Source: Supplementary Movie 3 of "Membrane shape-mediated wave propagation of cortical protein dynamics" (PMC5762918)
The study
The authors combine a mathematical model with live imaging of RBL-2H3 cells (a rat tumour mast cell line) to study the dynamics of proteins at the cell cortex and their relation to membrane shape. In all experiments, cells are sensitised with anti-DNP IgE overnight and stimulated with multivalent antigen (DNP-BSA).

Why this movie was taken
To record a cortical protein and the bottom (ventral) membrane in the same cell. Left panel: FBP17-EGFP, an F-BAR domain protein that binds membrane and active Cdc42, seen by TIRF microscopy, which shows only fluorescence close to the coverslip. The lookup table is inverted, so darker means more FBP17. Right panel: surface reflection interference contrast (SRIC), label-free; its light and dark levels depend on the distance between membrane and coverslip. The description does not say whether inversion also applies to this panel. The two channels were taken in rapid sequence. The printed clock runs from 0 to 199 s over 200 frames (about 1 s per frame); playback is 20X real time. Scale bar 20 µm.

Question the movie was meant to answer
How do FBP17 at the cortex and the membrane-to-substrate distance each behave over time and space, and are they related?

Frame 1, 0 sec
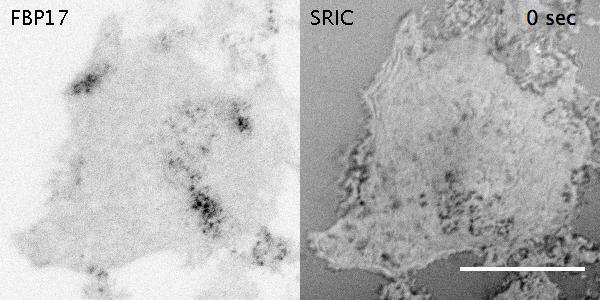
This is the ventral cortex of an adherent mast cell: plasma membrane, the thin actin layer beneath it, and the proteins that shuttle between cytosol and membrane. Antigen crosslinks IgE-bound FcεRI receptors, and in stimulated RBL cells this is known to set off travelling cortical waves of active Cdc42, FBP17, N-WASP and actin. FBP17 is well placed to join chemistry to shape: its F-BAR domain binds and bends membrane, it binds active Cdc42, and its SH3 domain recruits N-WASP and dynamin. The experiment asks whether membrane height over the coverslip changes with FBP17, and which leads.

At time zero FBP17 is already unevenly recruited. Most of the ventral cortex carries a faint, even pool, while puncta gather in an irregular band across the cell interior, densest at one end, with separate patches near one edge and on the opposite side. Punctate recruitment suggests assembly at discrete membrane sites, possibly curved ones. SRIC shows a broadly uniform, spread membrane with a mottled zone that partly overlaps the dense FBP17 patch but extends to one side of it, so the membrane there sits at uneven heights; which tone is closer is uncertain. The band may be a wave caught mid-passage, but one frame cannot show movement.

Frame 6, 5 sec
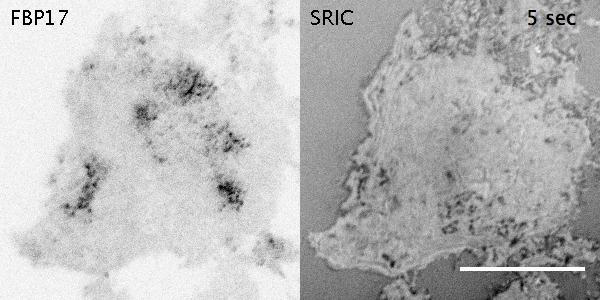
The cortex is propagating FBP17 waves, so the band in the first note was indeed caught in motion. The densest patch advances about 5 µm in 5 s, roughly 1 µm/s, while staying compact and leaving its former site nearly cleared. Drifting proteins would be expected to disperse, so FBP17 is probably binding at the front and dissociating behind, as in an excitable Cdc42-actin network with delayed inhibition. The patch on the opposite side of the band grows, then divides into two diverging clusters. The patch at the cell edge fades as another along the same side builds from a few puncta, and a small interior focus appears at about 4 s.

The membrane changes less. Its mottled zone thins slightly but lies behind the advancing patch, while new dark SRIC spots appear near the growing edge patch and where the fading one had been. This hints that height changes accompany or follow FBP17, but these few events cannot settle the order.

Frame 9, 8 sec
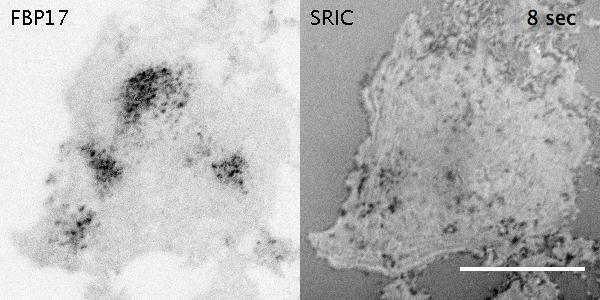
FBP17 recruitment fronts are now merging and splitting, so the cortex behaves as a set of interacting excitable patches. The patch at the top of the cell and the small interior focus fuse within about 2 s. A faint haze fills the gap first, then resolves into puncta, and by 8 s FBP17 is densest on the side nearer the left edge while the opposite side thins. Diffuse binding, perhaps to active Cdc42, may precede local assembly. Filling this fast suggests nearly synchronous recruitment from cytosol rather than protein drift. Two clusters on the opposite side likewise converge into one, while the edge patch splits into an inward cluster and another forming further along the edge.

Dark SRIC spots now occupy much of the ground the edge patch has vacated, between its two daughters, which favours membrane height following FBP17 there. The older mottled zone keeps fading. The large fused patch has only sparse small SRIC spots, so the coupling is either delayed or varies with location.

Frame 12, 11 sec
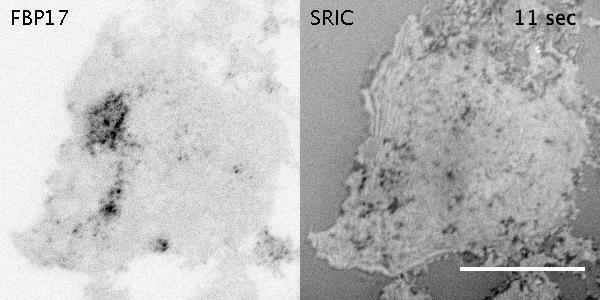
The cortical waves are converging on one side of the cell while FBP17 recruitment elsewhere collapses. The large fused patch meets the inward edge cluster by 9 s, and by 11 s the dominant patch sits close to the left edge. Its centre shifts about 8 to 9 µm in 3 s, faster than the earlier 1 µm/s, partly because fusion redistributes it. At 10 s faint FBP17 fills the edge-facing side while dense puncta trail on the interior side, again suggesting diffuse binding before assembly. A thin strand contracts into a focus further along, the opposite cluster almost vanishes, and a new focus ignites at the lower margin. The vacated cortex stays quiet, as expected if it is refractory.

The membrane response already differs by place. Dark SRIC spots remain where the inward edge cluster peaked at about 7 s and has since left, so the height change outlasts FBP17 there. The ground vacated by the large patch shows almost none, few underlie its present site, and the fading opposite cluster leaves only a faint mark.

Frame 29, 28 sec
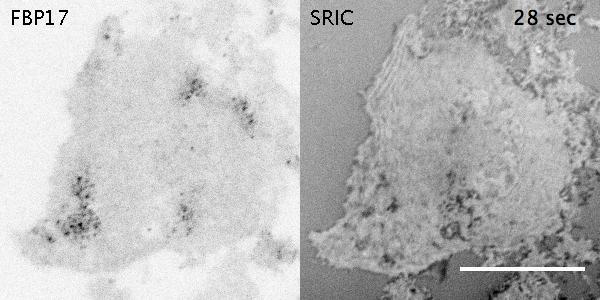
The cortex is ending one FBP17 wave at the cell edge while a second sweeps inward and vacated cortex recovers. The large patch shrinks and is gone by 17 s, probably because it ran out of excitable cortex. The strand focus strengthens and links with the spreading lower-margin focus into a band that travels away from the left edge, about 12 µm in 17 s (0.7 µm/s), weakening and breaking up. FBP17 also lights up along the opposite edge by 20 to 22 s, then moves inward as clusters. In the lower-left cortex, active in the earlier passage, a faint haze at 25 s becomes a punctate patch by 28 s, supporting diffuse binding before assembly and suggesting recovery from refractoriness within about 20 s.

The membrane gives its clearest timing yet. On ground the band crosses, dark SRIC spots appear abruptly at 21 to 22 s, just as FBP17 peaks there, deepen over the next few seconds, and are still dark at 28 s after FBP17 has gone. The height change therefore starts with the passing FBP17 pulse but lasts much longer, though timing alone does not prove FBP17 causes it.

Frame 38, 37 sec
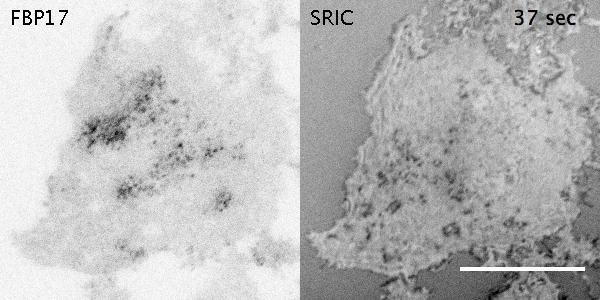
The cortex now relays FBP17 from several patches into one spreading wave that opens around a cleared centre. The lower-left patch collapses to a few puncta by 30 s while haze appears just inward of it; the haze condenses into a dense patch by 32 s. By 34 s sparse puncta bridge this patch with the top and right clusters. The left patch then splits, and by 37 s one band heads toward the left edge and another sweeps inward, at roughly 1 µm/s, with FBP17 depleted between their left arms. Such opposed fronts are expected if each can invade only excitable cortex, leaving a refractory zone behind.

The membrane changes with the left patch: dark SRIC spots begin there at 33 s, as FBP17 peaks, are clear by 34 s, then spread through the cleared gap and stay after FBP17 has left. Spots in the lower-left appeared in the same way, with FBP17 at 27 to 28 s, and persist. The right cluster, equally dense, leaves only faint marks, so coupling varies locally.

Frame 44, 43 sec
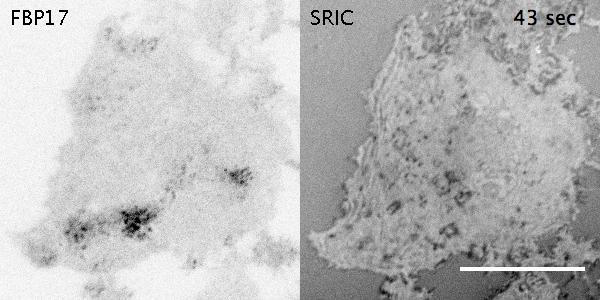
The cortex ends one FBP17 wave near the left edge while excitation restarts lower in the cell. The left-hand band fills into a dense patch at 38 to 39 s, then thins largely in place; by 43 s only sparse puncta remain, some near the top margin. As with the earlier edge wave, it probably ran out of excitable cortex. The inward band loses its left end, joins the separate right cluster by about 39 s, and its FBP17 becomes concentrated there around 41 to 42 s. Near the lower-left margin, faint haze and a few puncta at 40 to 41 s become two dense, linked clusters by 43 s, suggesting local recruitment from cytosol onto recovered cortex.

The membrane shows small new dark SRIC spots where the upper-left patch peaked at 39 s; they emerge within about 1 s of that peak and remain at 43 s, when FBP17 has nearly gone. But dark rings beside the new lower cluster predate it and persist, so not every SRIC mark reports the current wave.

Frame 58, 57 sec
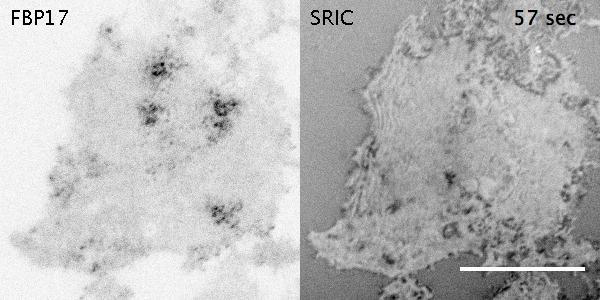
The cortex now carries one FBP17 wave along the lower margin while a new focus opens into a ring higher up. The lower cluster travels rightward about 14 µm in 14 s (1 µm/s), leaving cleared cortex; near 50 s it narrows into a file of dense puncta, thins, then strengthens again lower right. The former right cluster is gone by 45 s. A faint upper focus at 50 s becomes dense by 52 s and arcs around a depleted centre by 55 s. By 57 s the arc has broken into three clusters joined below by faint haze, as expected if excitation spreads outward from a refractory core.

SRIC shows the membrane change travelling with this wave: dark spots rise in the lower cortex at 45 to 46 s, as FBP17 peaks there, and further right at 49 to 51 s as the cluster passes, then stay crowded along its track long after it has moved on. Older left-side spots fade, so the height change appears reversible. Left-edge FBP17 peaks near 53 s and SRIC there darkens sharply at 54 s, though edge ruffling could contribute.

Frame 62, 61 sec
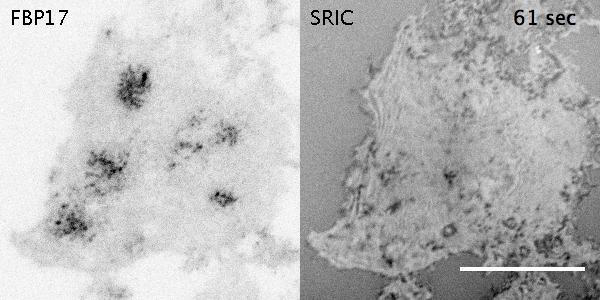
The cortex is shifting its FBP17 activity to the left side, while the ring seen at 57 s breaks down. The ring's two left clusters fuse by about 60 s and advance as one dense patch. Its right cluster thins, and the faint lower arc resolves only into sparse puncta, so that front probably failed to recruit enough activator to sustain itself. Near the left edge, haze at 57 s condenses within a second into a compact cluster that then spreads, and a second patch condenses below it by 61 s as nearby edge signal fades. The first site last peaked at about 33 s and the second at about 44 s, so cortex here recovered within some 27 and 17 s, which brackets the earlier recovery estimate of about 20 s. The lower-right cluster moves inward at about 0.7 µm/s and shrinks.

SRIC spots emerge by 59 to 60 s at the left cluster, which condensed at 58 s and peaks at 60 s. The membrane change thus begins while FBP17 is still dense, a second or two behind its arrival. The fused upper patch has only begun to gain faint SRIC contrast.

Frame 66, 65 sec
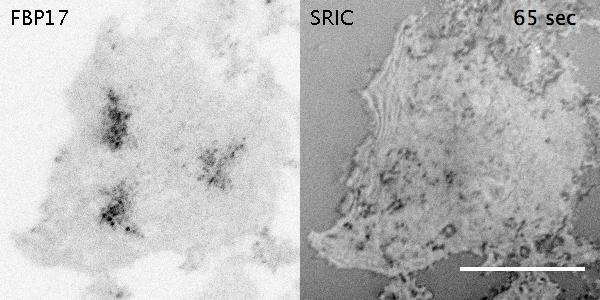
The cortex is regrouping its scattered FBP17 activity into three patches, leaving recently active sites cleared. The left cluster spreads toward the lower-left cluster by 62 s, then divides. Its upper arm joins the descending upper patch by 64 s, while its lower arm moves downward as the lower-left cluster fades, linking by 64 to 65 s with a small focus near the lower margin that had been present since about 59 s. By 65 s FBP17 is nearly absent where the left cluster began, consistent with fronts leaving a refractory core.

The ring's remnants fade on the interior side, supporting the failed front proposed earlier, but its right cluster recovers: haze joins it to the lower-right cluster at 64 s and gains puncta by 65 s.

Dark SRIC spots stay at the left cluster's original site through 65 s although FBP17 has drained from it since 62 s, so the changed membrane height does not need continued dense FBP17. The upper patch's vacated ground shows only fine spots, so membrane response still varies locally.

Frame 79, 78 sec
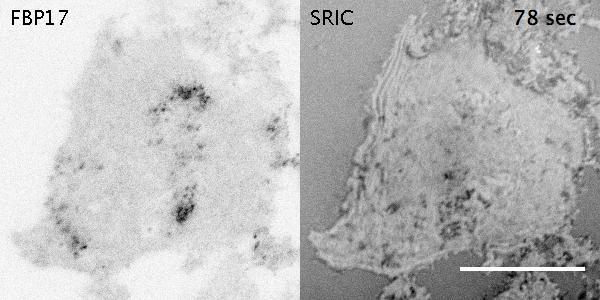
The cortex ends its left-side FBP17 wave while linked interior foci form a new front. The upper-left patch narrows near the left edge by 69 s and is gone by 72 s, like earlier edge waves, and the right cluster peaks at 67 s, then fades. The lower-left cluster compacts and advances inward; small foci that appeared ahead of it at 69 s link with it by 72 to 74 s into a long file of puncta. Because those foci arose separately, this looks like relayed local recruitment, at an overall 0.8 µm/s. The file then thins in the middle as FBP17 concentrates at its ends: a compact lower cluster and an upper focus that spreads into an arc. New puncta along the lower-left margin by 78 s suggest recovery there.

Dark SRIC spots start to build in the lower interior at 73 to 75 s, as FBP17 peaks there, and are strongest at 76 to 78 s when it has mostly gone, so the height change begins near the FBP17 peak but is greatest 3 to 4 s later. Older left-side spots fade. One central spot persists throughout, so it probably reports something other than these waves.

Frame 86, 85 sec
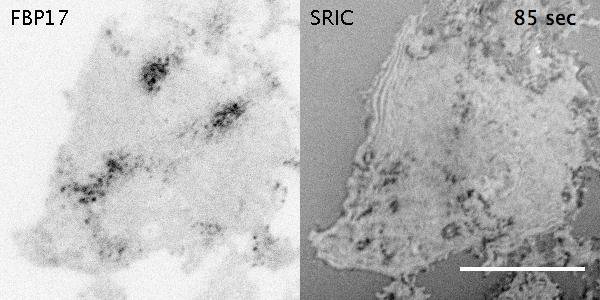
The cortex repeats an earlier sequence in its upper interior: an FBP17 arc opens into a sparse ring around a cleared core by 80 s, then breaks into separate fronts. The earlier ring formed and split about 25 s before, so this looks like a recurrent cycle set by cortical recovery. This time two parts strengthen: by 85 s one dense patch moves toward the left edge and another toward the right, while the ring's remaining arms fade.

Lower left, the margin cluster peaks at 80 s and collapses as a separate focus above it strengthens. The two link by 83 s into a slanting band, reaching inward as haze and fine puncta by 85 s, again suggesting relay rather than drift. The lower interior cluster is nearly gone by 84 s.

Dark SRIC spots rise from 81 to 82 s at the ring's left arm and the left focus, while FBP17 is still near its peak at both, and grow stronger by 85 s as it leaves. Of the two dense upper patches, the left-going one has only begun to gain fine SRIC spots and the right-going one shows none.

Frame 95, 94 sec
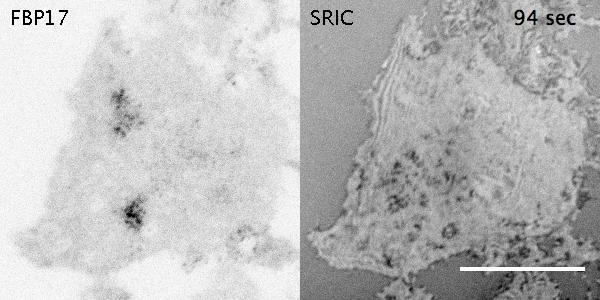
The cortex extinguishes three of its FBP17 fronts, leaving one strong cluster and one newly ignited patch. The upper patch thins by 88 s and is gone by 90 s before reaching the left edge. The right patch narrows to a single file of puncta at 90 s and is nearly gone by 92 s, while faint puncta on its interior side never consolidate, so that front probably met poorly excitable cortex. The lower-left band swings into a file reaching the lower margin at 88 s, contracts into one cluster by 90 s, then creeps inward at about 0.8 µm/s. Two faint foci appear near the upper-left edge at 92 s and join by 94 s, suggesting fresh local recruitment.

Dark SRIC spots crowd the left cortex by 88 s, where the band is just peaking, and persist to 94 s after it leaves. The vacated upper site keeps fine spots that appeared as FBP17 peaked there near 86 s. The right site stays unchanged before, during and after its equally dense patch, so lag cannot explain the lack of contrast; the membrane there seems to respond much less.

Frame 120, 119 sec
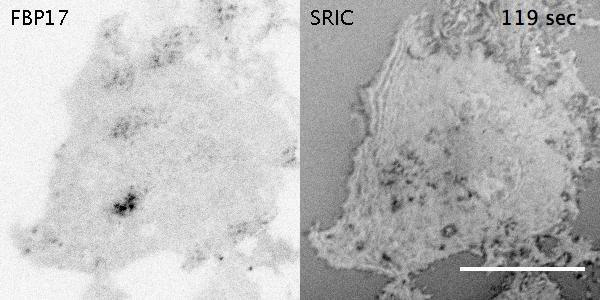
The cortex completes another cycle and returns close to its 94 s pattern. After intense activity elsewhere, FBP17 again marks a compact lower-left cluster and a fainter upper-left patch, each within about 3 µm of its earlier site. This supports the roughly 25 s recurrence proposed for the ring, probably set by cortical recovery.

In between, the 94 s upper patch moves to the left edge and fades by 106 s. A new right-interior patch appears by 98 s and breaks up; a dense cluster lights the lower-left margin from 99 s, stretches into a band and fades by 108 s; and a dense lower-central patch peaks near 107 s and is gone by 111 s. An upper arc gives way to a band that reaches the right edge by 115 s. The returning lower-left cluster first stands out near 110 s and travels inward at about 0.8 µm/s.

Dark SRIC spots grow at this cluster's site from 111 s as FBP17 builds there and remain at 115 to 119 s, after it has moved on. The upper arc leaves a modest mark and the right band almost none, supporting regional differences in membrane response.

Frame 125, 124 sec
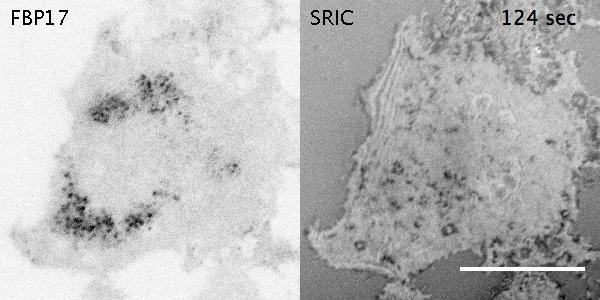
The cortex re-excites its left half as FBP17 fronts converge, fuse and reopen around a quiet core. The upper-left patch and another nearer the top strengthen by 120 s, fuse through a hazy bridge at 121 s, and form one dense patch at 122 s. This then divides into two clusters by 124 s. Below, the compact cluster stretches into a thin line, while separate haze near the left edge gains puncta at 122 s. The two link into a lower-left crescent by 124 s, so recruitment onto recovered cortex, rather than protein drift, probably builds this front. The core between the upper and lower fronts includes ground the lower cluster crossed after 111 s, and is probably still refractory.

SRIC contrast begins to recede in much of that core, as expected if the height change reverses. Fine spots appear in the upper-left cortex by 123 s, about 1 s after FBP17 peaks there, so the membrane in this region responds promptly too, though with finer spots than in the lower-left.

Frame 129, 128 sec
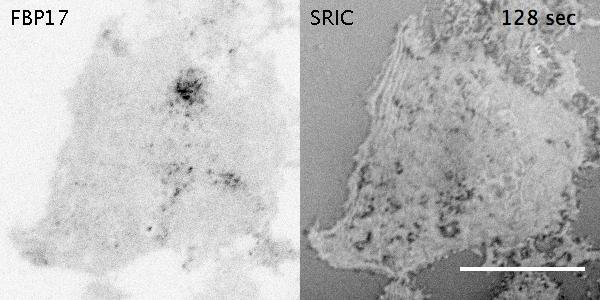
The cortex shuts down FBP17 recruitment across its left half while the surviving fronts move into the interior. The lower-left crescent is still dense at 125 s, thins at 126 s, is weak at 127 s and has nearly vanished by 128 s. Because it fades largely in place, FBP17 probably dissociates over a broad area; what remains stays punctate as it dims, with no sign that clustered assemblies are lost before diffuse binding. The upper-left cluster contracts and disappears by 127 s. Its former neighbour compacts and advances away from the left edge at about 1.2 µm/s, leaving recently active cortex behind. The crescent's inner arm narrows to a file, while haze ahead of it gains sparse puncta by 128 s, suggesting weak relay toward the right focus.

Dark SRIC spots strengthen sharply along the lower-left cortex at 125 to 126 s, where FBP17 peaked at 124 to 125 s, and remain after it leaves. The height change therefore sets in within 1 to 2 s of the FBP17 peak, and keeping the changed state does not require sustained dense FBP17.

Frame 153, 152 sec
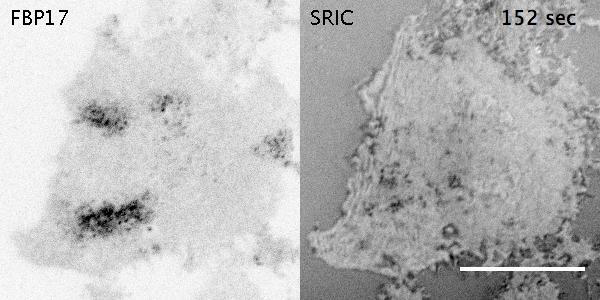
The cortex falls almost silent, then restarts as paired fronts on the left. By 132 s the right focus and inner arm have become two dense FBP17 clusters. These merge by 134 s into one dense patch between their former sites, and by 140 s it is gone, as expected if colliding fronts run out of excitable cortex. Only a weak interior strand remains, and its brightest end later reaches the right edge. On the left, a diffuse punctate patch forms at 142 to 144 s on cortex last active near 112 s, so the restart comes about 30 s later, well after the roughly 20 s recovery inferred before. By 152 s dense fronts lie above and below that site, separating at about 0.9 µm/s each, probably around a refractory core. A sparse interior patch also spreads into a ring by 148 s and persists only at its top.

SRIC supports a reversible height change: left-side spots fade by 140 s, begin to darken at 142 to 143 s as FBP17 peaks in the new patch, and are deepest near 147 s after it has gone. Further along, spots appear under the descending front at 151 s, again as FBP17 peaks.

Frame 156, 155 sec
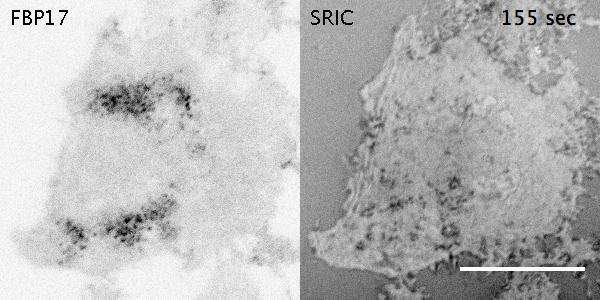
The cortex continues to widen its quiet core as the two FBP17 fronts separate, one fusing with a neighbour and the other splitting. The upper front advances at about 1 µm/s and spreads inward, while the ring's surviving top strengthens into an arc. Sparse puncta bridge the two by 153 s, and by 154 to 155 s they form one band. Below, the descending front lengthens toward the left edge and into the interior; its middle thins at 154 s and is nearly empty by 155 s, leaving two clusters. Its ends probably reached recovered cortex while binding in the middle was lost. The right-edge patch almost disappears, like earlier edge waves. The core gains no FBP17, consistent with refractoriness.

Dark SRIC spots increase in the lower interior from 153 to 155 s at the lower front's inner end, while FBP17 is still near its 154 s peak there, although one spot is the persistent one. Older spots in the core thin, while the upper cortex shows only fine marks.

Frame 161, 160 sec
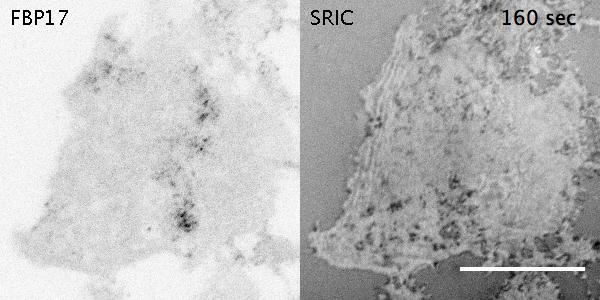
The cortex shuts down FBP17 recruitment across its left half, and the surviving fronts line up along the interior side of the quiet core. The upper band is densest at 156 s, splits by 157 s and leaves a small remnant that fades. Its left part then thins to scattered puncta by 160 s, while its right part becomes a broken file moving inward at about 0.6 µm/s. Below, the left-edge cluster is lost by 157 s and the middle one by 158 s, but the inner end condenses and advances at about 0.9 µm/s. Haze and sparse puncta begin to bridge it to the upper file from 159 s, suggesting weak relay through excitable cortex. The core stays empty, probably still refractory. A similar left-side collapse occurred about 30 s earlier.

Dark SRIC spots hold in the lower interior where FBP17 lay 2 to 3 s before, and new ones appear at 157 to 158 s further inward, as the condensing inner end arrives and before its FBP17 peaks at 159 s. In this cortex the height change therefore accompanies the front and then outlasts it. The upper cortex beneath the former band changes more weakly, with fine spots.

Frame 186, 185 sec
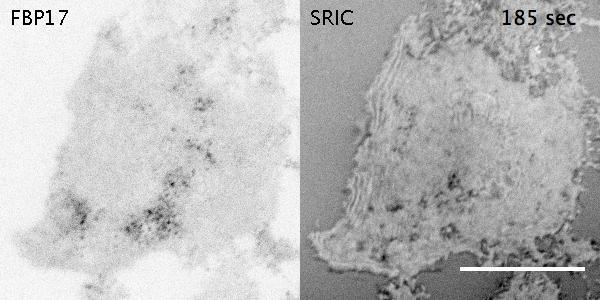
The cortex repeats its left-side cycle and returns to a pattern much like that at 160 s, with FBP17 in a broken file along the interior side of a quiet core. This again supports recurrence at about 25 s. The interior clusters dwindle by 168 s as faint left-edge puncta, seen at 164 s, become two dense clusters. By 172 s these form a band reaching inward, while a separate patch assembles near the lower right. The left band then clears in the middle, leaving fronts above and below. The upper is gone by 185 s; the lower is a weak focus at 177 s, dense at 181 s, then two clusters by 185 s. A sparse interior ring at 181 s keeps mainly its right side, probably because excitation elsewhere fell below threshold.

SRIC darkens near the left edge at 168 to 170 s and further inward at 172 to 174 s, in each place within 1 to 2 s of the FBP17 peak. The spots outlast FBP17 and largely fade by 185 s, so membrane height again recovers after roughly 10 to 15 s. At the site dense at 181 s the overall SRIC tone drops clearly from 183 s, though with few discrete spots.

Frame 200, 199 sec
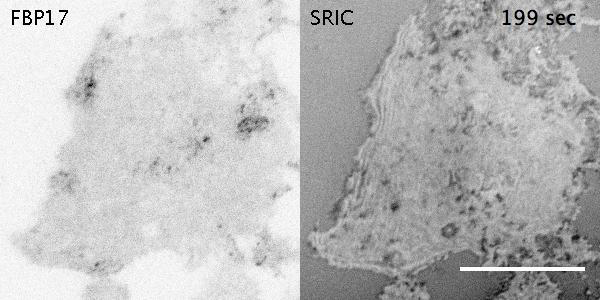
The cortex again clears its main FBP17 fronts and reignites at the edges and interior. The lower-left clusters part: one fades at the left edge by 192 s, while the other moves inward at about 1 µm/s, narrows to a file by 192 s and is nearly lost by 194 s. An upper patch builds by 187 s, peaks near 189 to 190 s and fades. Faint interior puncta at 192 s become a sparse patch by 194 s, then spread and thin centrally by 197 s. Part of it reuses cortex on the right side of the 181 s ring, active only 13 s before, so 25 s is not a fixed period. By 199 s FBP17 marks a dense right patch and two recovered left-edge sites.

Dark SRIC spots increase in the upper cortex from 189 s, as FBP17 peaks there, and shift rightward in the lower interior at 192 to 194 s, persisting at 199 s after FBP17 has gone. Across the movie, the height change usually sets in around the FBP17 peak or 1 to 2 s later, is greatest 3 to 5 s after it and recovers within roughly 10 to 15 s, with regional differences. FBP17 could help drive the change, but timing alone cannot exclude actin or another later wave component.

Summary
Antigen-stimulated mast cell cortex behaves as an excitable sheet. FBP17 is recruited locally, probably from the cytosol, forms dense punctate fronts that stay at one place for only about 4 to 5 s, then dissociates, leaving cortex temporarily unresponsive. In other RBL mast cell work, N-WASP and FBP17 clusters precede Arp2/3, and the phosphatase SHIP1 trails FBP17 and marks its refractory phase (PMC11378572); none of these partners is imaged here. Fronts already present at 0 s travelled at roughly 1 µm/s, fusing and splitting. Many died near cell edges (by 17, 43 and 72 s), others in the interior. Opposed fronts opened around cleared ground at 37 s, and rings formed at 55 and 80 s. The left half shut down by 128 s, fronts that met in the interior were gone by 140 s, and activity restarted on the left by 144 s. Similar patterns recurred after about 25 s (94 and 119 s; 160 and 185 s); individual sites mostly refired after 24 to 32 s, though one interior site did so after 13 s. The membrane responded with discrete, mostly reversible SRIC spots that appeared with or just behind FBP17 and outlasted it. At 199 s new FBP17 patches marked the right side and left edge, so the activity was continuing.

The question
The movie answers partly. FBP17 forms propagating, recurrent waves, and membrane height changes in patches along the same paths. The two are related but offset: SRIC typically reaches half its change about 1 s after the local FBP17 peak (range 1 s before to 2 s after), or about 2 s after FBP17 itself is half recruited. The change is greatest 3 to 5 s after the peak, when FBP17 has largely left, and is half recovered about 11 s after it. Clear examples are 21 to 28 s (band), 45 to 52 s (lower cortex), 73 to 78 s (lower interior), 124 to 128 s (lower left) and 142 to 152 s (left). Where FBP17 is equally dense, the response is strongest in lower and left cortex, finer in upper cortex and nearly absent in the upper right; some spots predate FBP17's arrival. Sampling is 1 s and the two channels were taken one after the other, so onsets cannot be ordered more finely. The sign of the height change is unknown, and timing does not show that FBP17 causes it.

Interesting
First, lower and left cortex responds more strongly in SRIC than upper cortex, and much more than right cortex. Adhesion, membrane tension or resting height may tune the coupling. I am confident of the difference, not its cause. In the same study's osmotic-shock movies, both hypo- and hyper-osmotic shock abolish the FBP17 waves and they return afterwards, so the system is sensitive to volume, tension or both. Mapping local SRIC amplitude in many cells, with adhesion markers and graded osmotic changes, would test this.

Second, faint FBP17 haze often precedes puncta at new sites (25 to 28 s, 40 to 43 s). At equal local brightness FBP17 is less punctate while building up than while leaving. Diffuse binding, perhaps to active Cdc42, may prime curvature-linked assembly, and clustered molecules may leave last. I am moderately confident of the order, though dim puncta could mimic haze. Faster TIRF with a Cdc42 sensor and F-BAR or Cdc42-binding mutants would test this.

Third, a few SRIC marks persist while waves pass, including a central spot and a ring near the lower margin (37, 128 and 199 s). They could be stable adhesions or membrane invaginations. I am confident they persist, unsure what they are. Paxillin or clathrin imaging with SRIC would help.

